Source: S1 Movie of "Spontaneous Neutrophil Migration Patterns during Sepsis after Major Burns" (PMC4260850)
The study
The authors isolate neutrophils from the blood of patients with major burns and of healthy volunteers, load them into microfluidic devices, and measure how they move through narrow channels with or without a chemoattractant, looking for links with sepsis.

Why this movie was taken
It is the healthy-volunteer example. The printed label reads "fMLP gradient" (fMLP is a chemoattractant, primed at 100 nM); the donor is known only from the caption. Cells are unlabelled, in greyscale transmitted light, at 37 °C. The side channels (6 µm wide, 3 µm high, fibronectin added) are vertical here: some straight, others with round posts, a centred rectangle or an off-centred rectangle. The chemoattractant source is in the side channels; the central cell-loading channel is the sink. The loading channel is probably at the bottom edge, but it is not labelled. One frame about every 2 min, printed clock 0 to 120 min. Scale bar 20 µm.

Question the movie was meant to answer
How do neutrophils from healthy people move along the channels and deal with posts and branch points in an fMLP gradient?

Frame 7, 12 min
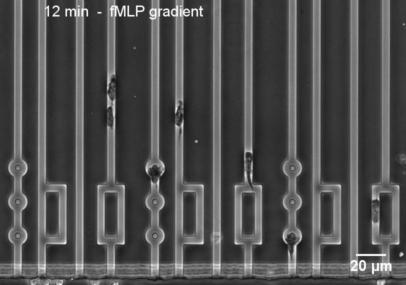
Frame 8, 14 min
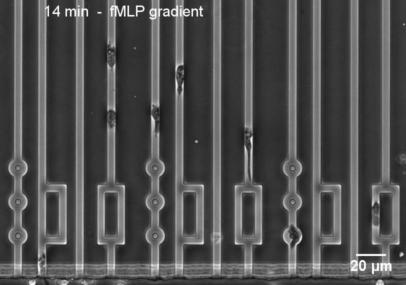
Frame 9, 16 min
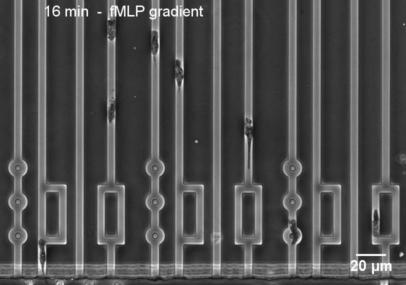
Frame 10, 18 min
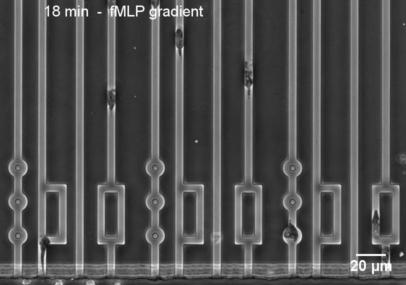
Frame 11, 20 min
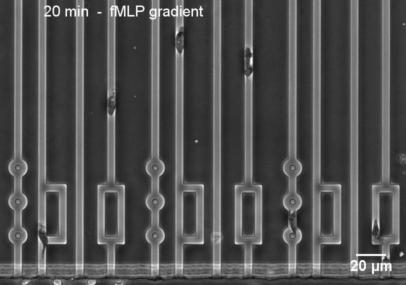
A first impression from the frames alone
Directional failure in open channel occurs only in the most heavily used channel. Seen: at least four neutrophils use this channel (two by 2 min, then entries at about 58 and 78 min). Three stall or reverse in open straight channel: the follower (about 12-42 min), the cell at the far limit (68-90 min) and the last cell (84-120 min). The first cells seen in two straight channels run compactly at roughly 27-31 µm/min, one at 64-70 min and one at 114-120 min, so neither elapsed time nor general gradient decay explains the failures. Known: neutrophils can bind, internalise and degrade formyl peptides, and a cell that fills a channel can disturb diffusion. Inference: predecessors ahead in a narrow channel may consume or screen fMLP, or secrete signals, so later cells receive weak or inverted guidance. If so, neutrophil recruitment in a confined path would be self-limiting. The cell that ran near 29 µm/min at 60-62 min is a partial exception, though it then slowed and probably became the shuttling cell. With only one such channel, a local defect is a serious confounder.

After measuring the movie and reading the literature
Later neutrophils falter in one busy channel
In one healthy-donor movie, two of four later-entering immune cells reversed in open channel against none of ten first-seen cells, but both were in one channel where the first cell had also slowed near the same spot, so the movie cannot show that earlier cells spoil the signal for later ones.

The deciding tests could not be run. No fMLP or tracer profile exists for this movie, and only one healthy-donor fMLP movie is supplied. One test that could be run came out against the idea: the first cell seen in the suspect channel slowed where later ones stalled.

Neutrophils here crawl up closed-end channels towards fMLP. Kymographs of all twelve channels, with extents and speeds from cell-free background in the busy channel, show open-channel reversal in 2 of 4 later entrants and in 0 of 10 first-seen entrants (p=0.066). Both reversing cells are in the channel beyond the leftmost centred rectangle, entered four times. The second cell stalls from 12 to 30 min, then steps back and forth; the last shuttles from 84 to 120 min with almost no net gain. Single users of two other channels run at about 27 µm/min at 66-70 and 114-118 min, so general loss of gradient does not explain it.

Several measurements go the other way. The leader of the busy channel slowed to 1.6 and 1.2 µm/min at 6-10 min with none ahead in view. The stalled fronts of three of its four cells lie near a fixed mark visible from the start, though a random landmark would do as well with probability 0.11. The third entrant passed that place without stopping, falling from 29.7 to 15.9 µm/min. In the other channel used twice, the second cell passed at 11-15 µm/min. The first cell seen in that same channel lost direction within its rectangle for about 34 min.

In the patient movies, first or sole cells turned back in open channel in 5 of 8 channels scored. Conditions differ, so this shows only that reversal needs no predecessor.

The paper states that the channels are closed at the far end, so cells that left view were probably still upstream; that is inference. It tabulates healthy oscillation and through-passage; Figs 3 and 4 plot other conditions, and I found no analysis by entry order. The nearest work I opened measured tracer raised ahead of neutrophils and lowered behind them in narrow channels, altering the next cell's branch choice. Follower reversal in an unbranched channel would be the new part. fMLP consumption is less likely: a reservoir assay excluded scavenging and a stop signal as limits on recruitment.

A predecessor effect (about 35%), a local spot (30%) and ordinary variation (27%) all remain; one channel cannot separate them. The check needed is reversal by entry order across many closed-end channels, with tracer imaged.

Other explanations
1) Local defect or sticky spot near y=90 in D (about 30%). For: three of four cells, leader included, stall nearby; a fixed mark is there from 0 min; D3 slows just after it (29.7 to 15.9 µm/min). Against: D3 does not stop; the mark may be dust; landmark test P=0.11; D4 ranges over about 60 µm; shuttling also occurs at the top edge.
2) Cell-to-cell variation, with slow cells failing as the gradient stabilises (about 27%). For: Table 2 healthy fMLP 'through' 88 +/- 6.3%, oscillatory 2.3 +/- 5.7%; PMC5507070 links stopping to slow or late cells. Against: failures cluster in one channel; G ran at 27 µm/min at 114-118 min.
3) fMLP consumption or a secreted stop signal (about 6%). For: self-generated gradients leave following Dictyostelium undirected. Against: PMC5507070 tested scavenging and a stop signal for neutrophils in fMLP and excluded both as limits on recruitment, in a reservoir geometry.
4) Tracking or background artefact (about 2%). A plain median background leaves a false line at y=108 in D; cell-free background removes it and the tracks remain.

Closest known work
Nearest: PMC7220926 (opened). Same: neutrophils in small channels, 100 nM fMLP, the first cell raises tracer ahead, lowers it behind, displaces fluid and alters the next cell's path. Differs: choice at bifurcations. Left as possibly new: stall and reversal of a follower in an unbranched closed-end channel, which this movie does not establish.
PMC5507070 (opened): recruitment to fMLP stops at about 90 min with gradient stabilisation; scavenging and stop signal excluded. Differs: reservoir counts.
PMC4794234 (opened): self-generated gradients leave following cells undirected; Dictyostelium, folate.
PMC8653704 (opened; review): reverse migration of neutrophils in microchannels; the Hamza and Wang originals it describes were not read.
PMC5789854 (opened): mazes; no occupancy effect in the passages read.
PMC13117676 (not opened, abstract): leader-follower branch choice in single-cell trains.

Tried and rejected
Whole-movie median background for D: rejected, contaminated by stalled cells. 'Only later occupants stall': rejected, D1 and F pause. General gradient decay alone: rejected by fast runs at 66-70 and 114-118 min. Complete obstruction at the mark: rejected, D3 passes. Mark as debris left by the cells seen stalling: not the sole origin, visible at 0-2 min; its later contrast rise could be focus or added debris. Corrected from my first version: D3 did not keep 25-30 µm/min past the mark, it fell to 15.9. The other movies as a clean control: rejected, patient cells or no chemoattractant.

